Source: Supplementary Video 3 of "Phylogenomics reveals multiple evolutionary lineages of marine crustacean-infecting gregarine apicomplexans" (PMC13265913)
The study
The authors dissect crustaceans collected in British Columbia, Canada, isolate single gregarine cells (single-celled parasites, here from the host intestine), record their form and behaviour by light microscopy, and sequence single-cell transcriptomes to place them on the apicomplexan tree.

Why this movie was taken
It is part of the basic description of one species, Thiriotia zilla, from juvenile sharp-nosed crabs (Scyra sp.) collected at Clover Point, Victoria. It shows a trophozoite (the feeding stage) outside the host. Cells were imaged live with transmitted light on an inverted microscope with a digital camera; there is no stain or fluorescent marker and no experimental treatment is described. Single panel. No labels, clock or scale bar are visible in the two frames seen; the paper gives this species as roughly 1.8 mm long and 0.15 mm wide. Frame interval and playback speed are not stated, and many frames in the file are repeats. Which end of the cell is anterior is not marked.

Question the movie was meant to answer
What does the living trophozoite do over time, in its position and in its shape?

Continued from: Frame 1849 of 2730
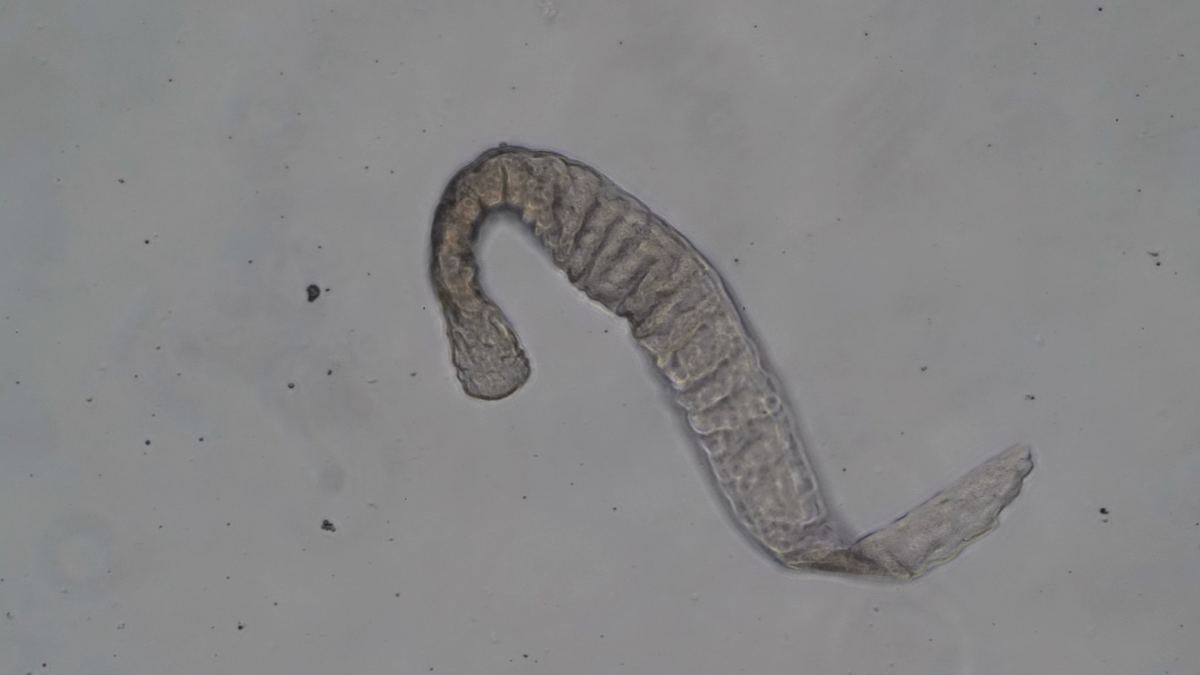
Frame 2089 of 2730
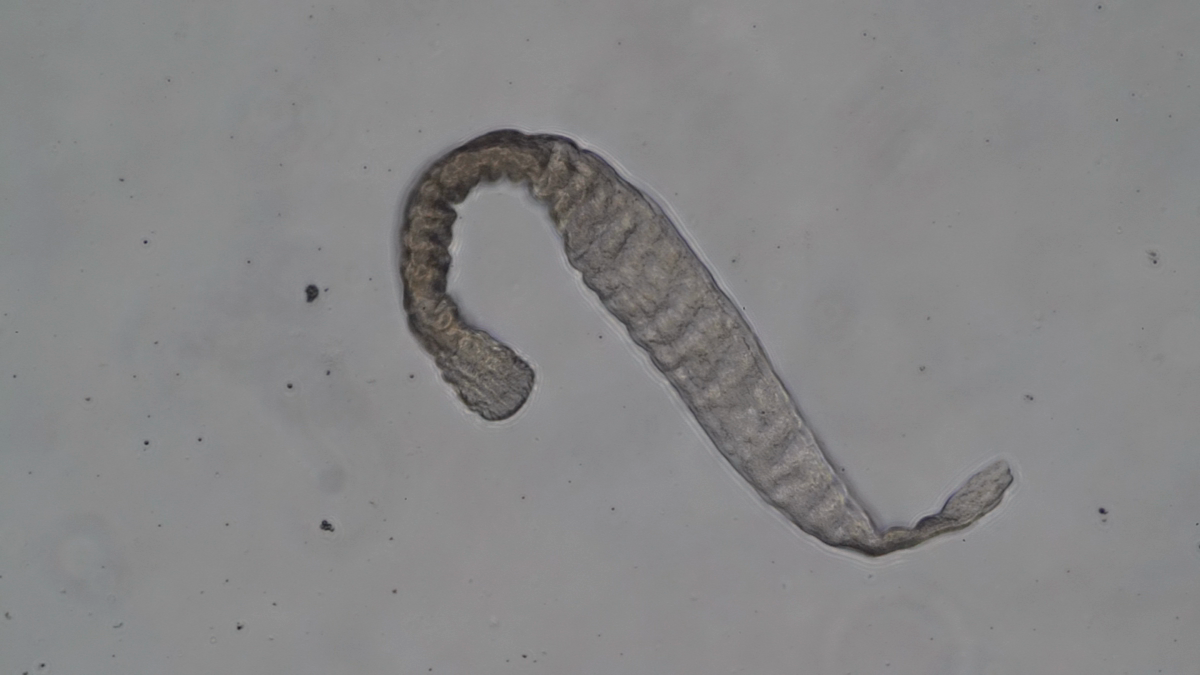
The trophozoite is sending a second wave of narrowing from its blunt end, which supports the earlier suggestion of repeated peristalsis. The narrow, dark zone that began as a short neck spreads steadily over the arch and into the base of the trunk, where a shoulder now separates narrow from wide. Circumferential contraction probably advances at this front and displaces cytoplasm toward the tapered half, although the trunk does not clearly widen. Behind it the neck has not refilled: the blunt knob keeps its girth, so the narrow zone is lengthening rather than travelling as a compact ring. Regular scallops sharpen along the arch's inner side, as expected of pellicle buckling there.

The trunk itself moves opposite to the wave. Its transverse folds glide past stationary particles toward the blunt end by about 8% of the body length, so contraction passes tipward over a body that is advancing. The pinch shifts slightly tipward and then stays put while the arm's base is drawn through it into the trunk; the blade beyond slims and shortens through this feeding, emptying or twisting. With the blunt end moving little, the arch bulges outward to take up the incoming length.

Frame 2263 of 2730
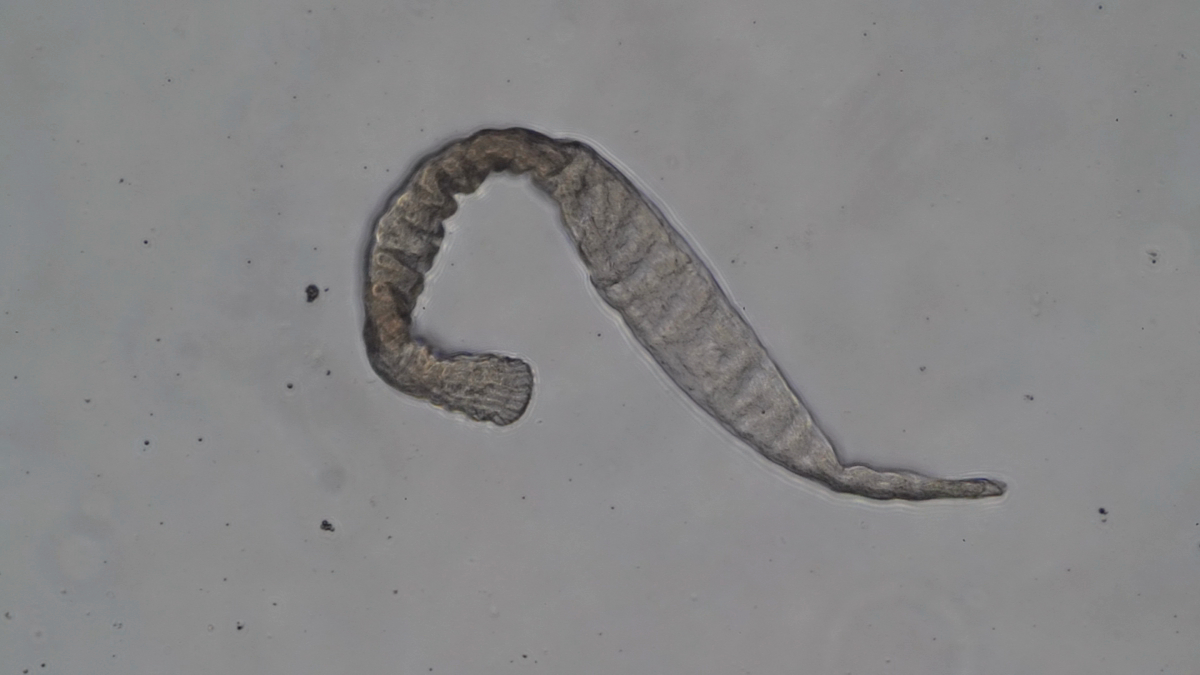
The trophozoite is refilling part of its neck behind the second narrowing, as expected if a contracted band relaxes once the wave has passed. From about a third of the way through the interval, the stretch midway between blunt knob and arch steadily widens and clears, splitting one long dark zone into two: one beside the knob, the other over the arch and pressing into the trunk's base. The earlier failure to refill was therefore a lag. The trunk slims and its broad part shortens meanwhile, so cytoplasm is probably leaking back into the neck, although rotation of a flattened trunk would also narrow it.

The refilled stretch bulges between deep inner creases, and the knob bends almost to a right angle. Both ends hardly move, yet the trunk between them glides toward the blunt end by about 7% of the body length. It can do so because the rear kink is pulled straight while the arch swings outward, so length is taken from one bend and fed into the other. Near the tip, the pinch clears and shifts with the trunk as the blade becomes a straight, tapered arm, favouring untwisting.

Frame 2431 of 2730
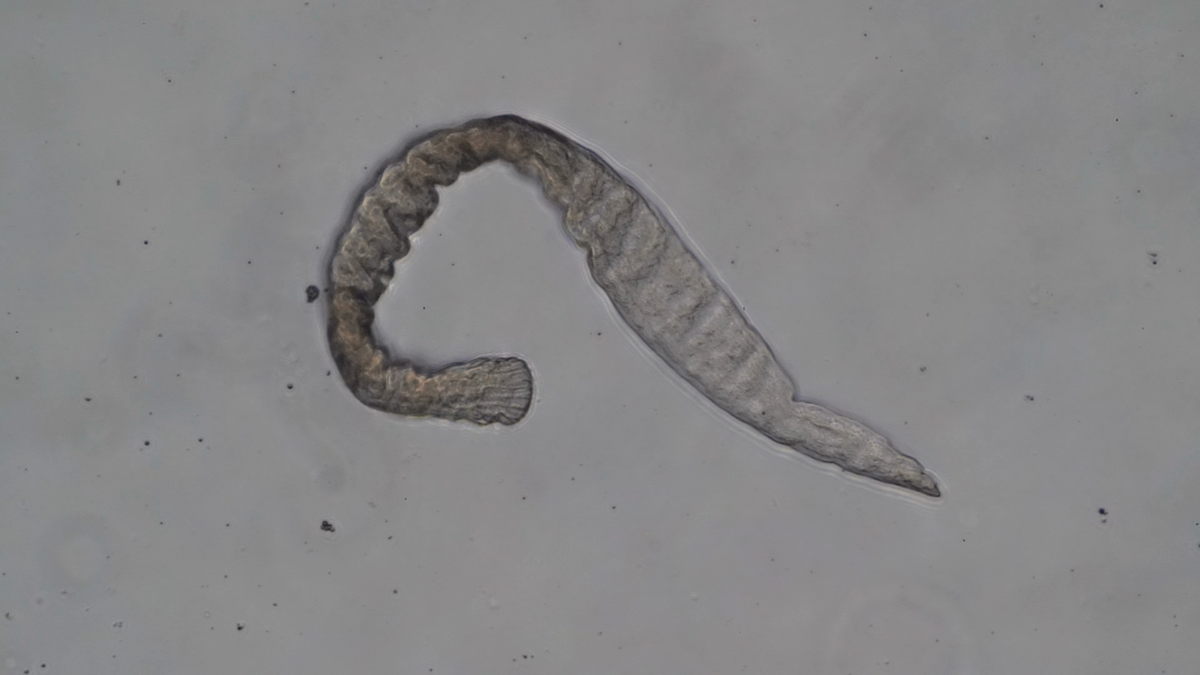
The trophozoite glides forward with its whole rear two-thirds moving together, while its front end stays almost fixed. Trunk and tapered arm, now nearly in line, advance toward the blunt end along their own axis by about 6-7% of the body length, and the tip follows in their track. Because the blunt end does not move away, the oncoming body pushes the arch outward and the curl grows wider. What looks like one half shortening and the other extending is mostly this forward feeding, since surface marks nearly keep their distance from the blunt end.

The second narrowing continues over the moving body. The trunk's abrupt shoulder becomes a gradual taper as narrowing spreads into its base, so its broad part shortens; contraction there could return some cytoplasm through the arch, although no flow is resolved. The arch remains dark and narrow, so it has not yet relaxed as the stretch nearer the knob did.

The tapered arm widens and clears as it follows, and the notch at its base moves toward the arch. Some trunk cytoplasm may be filling it, but rotation of a flattened arm could look similar.

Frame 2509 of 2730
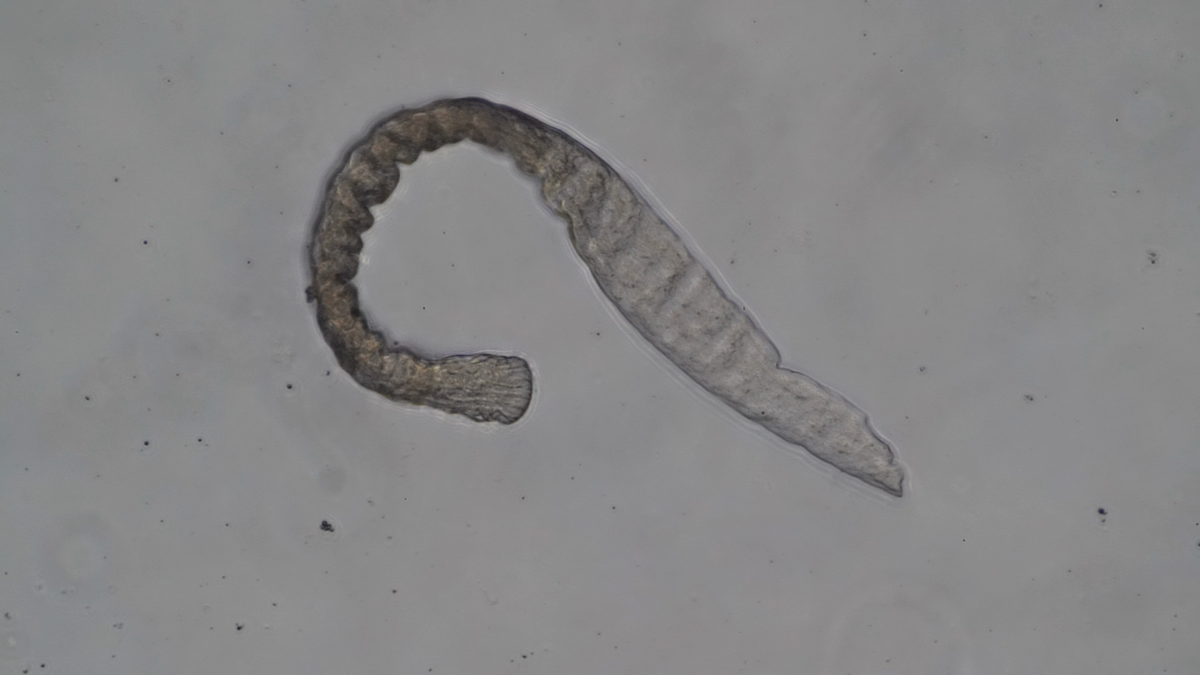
The trophozoite stretches its front limb slightly while the rest of the body glides in behind it. The stretch that had refilled slims steadily, so the two dark zones on either side of it merge into one long, narrow limb. Surface marks along the limb move a little farther from the blunt knob, as expected of circumferential squeezing at nearly constant volume. As this happens, the limb's deep inner creases flatten into finer scallops, probably because stored pellicle is being drawn out. The blunt knob stays put and shows fine lengthwise lines, probably the surface folds typical of gregarines.

Because the limb gains a little length while losing girth, that stretch need not require inflow from the trunk. The trunk keeps nearly the same length, and its shoulder and notch shift together toward the arch with the arm, by about 3% of the body length: the signature of gliding along the axis. The arm widens as it follows, by filling or by rotation of a flattened arm.

With the blunt end fixed, the advancing body bows the arch outward until the limb reaches a stationary particle.

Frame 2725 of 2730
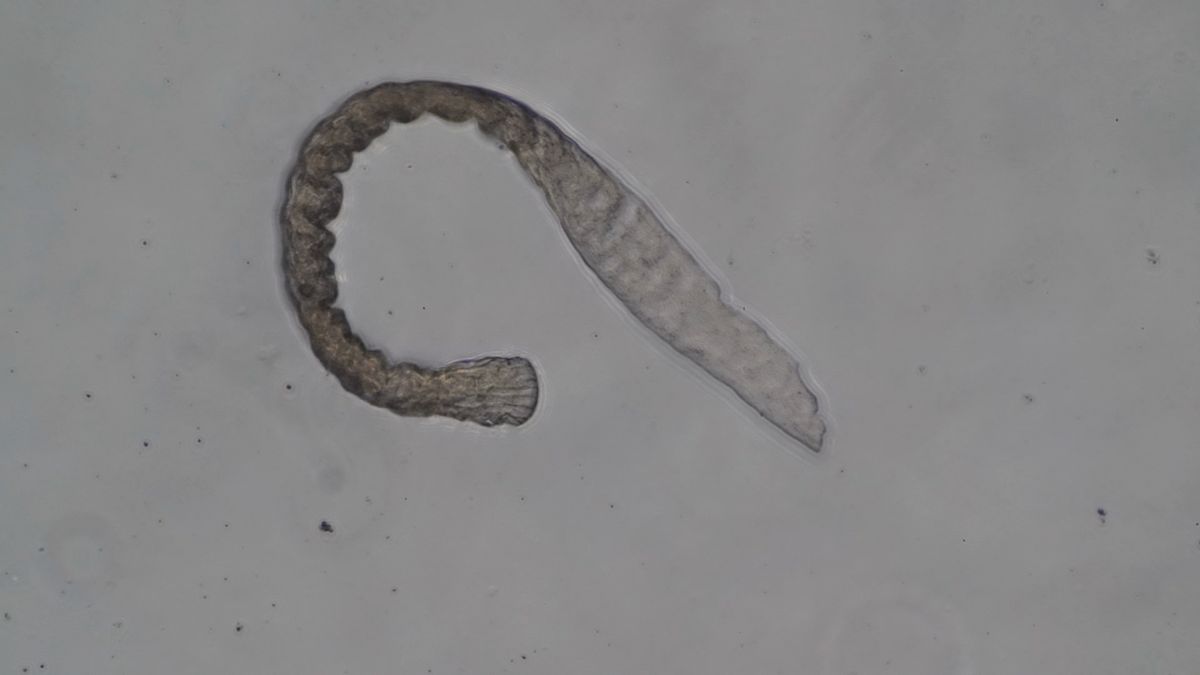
The trophozoite ends the movie still gliding, and still in its second wave of narrowing, which keeps advancing into the trunk. The trunk slims and its shoulder smooths into a gradual taper as its base is drawn into the dark limb. Trunk and arm move together along their axis toward the blunt end by about 8% of the body length, so the tip moves inward because it is carried along. The inner scallops persist, so the pellicle there stays buckled.

The blunt end shifts only slightly, so the oncoming body bows the arch steadily outward into a wide curl, and the limb passes over or under a stationary particle. Over the movie, the cell's middle has slid along its own path by about nine-tenths of a body length, steadily and always with the blunt end in front, while the body's centre has moved about a third of a body length. Two waves of narrowing ran the opposite way along the body, but only the second was seen to start near the blunt end. Steady axial progress through both waves fits gliding driven at the surface; whether the waves add thrust cannot be judged here.

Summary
This gregarine trophozoite is a single large cell that glides slowly along its own axis, blunt end in front, while its flexible pellicle bends, folds and changes girth. In other eugregarines actin and myosin lie in the pellicle folds, and actin-rich rings may gird the cortex (PMC3849649); the motor is not seen here. The frame interval is unknown, so times are frame numbers.

From frame 1 to about 1500, the body slid through a nearly stationary U while the rear bend was pulled straight and the blunt end crept forward. From about 1600 the blunt end almost stopped, the body kept coming, and the front curled into a widening arch (1681-2725). A narrow zone present beside the U at the start spread toward the tapered tip (to 1681), and the stretch behind it refilled (1537-1681). A second narrowing began near the blunt end (by 1849), spread into the trunk, partly refilled behind (2263), then merged into one long dark limb (2509-2725).

Midline length stays within about 10% of its average, so most apparent shortening of the tapered half is forward feeding into the blunt half. Some girth change may be a switch between round and flattened cross-sections.

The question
The trophozoite changes position by gliding. Surface folds in its middle move toward the blunt end past stationary particles at about 3-4% of the body length per 100 frames, adding up to about nine-tenths of a body length, while the body's centre moves about a third of a body length. The ends move less and in turn: the tip lags until about 1500, and the blunt end is nearly fixed after about 1600. Drift is unlikely, because it would carry the bends along, whereas here the body slides through them.

Its shape changes slowly, continuously and partly reversibly. It bends, curls, probably twists at the dark pinch, and twice passes a narrowing toward the tapered tip. Frames 883, 1537, 2263 and 2725 show this clearly. The authors' own title for the movie, bending, twisting and curling while gliding, agrees. Real speed and behaviour in the host gut remain unknown.

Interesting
1. The blunt end stalls while the body behind keeps advancing, and the front curls. Thrust may be spread along the body, so a blocked or stuck front buckles it. The unequal advance is clear; the cause is a guess. Beads on the surface, traction measurements and actin or myosin inhibitors would test it.

2. Narrowing travels opposite to the gliding direction. It could be peristalsis that adds thrust, or a separate way of moving cytoplasm. Many narrow zones are dark, but the link is loose, so flattening, twisting and crowded granules remain possible. With two waves in one cell, and only one start seen, confidence is low to moderate. Three-dimensional membrane imaging, granule tracking and calcium imaging would help.

3. The limb buckles into regular scallops on its inner side, while the blunt knob shows lengthwise lines (frame 2725). A relative, *Thiriotia pugettiae*, has a rounded, slightly broadened front bearing the attachment area (PMC3069048), and here the blunt end leads, so the knob is probably the front. Whether it is built differently from the limb is a guess; electron microscopy and adhesion assays would tell.

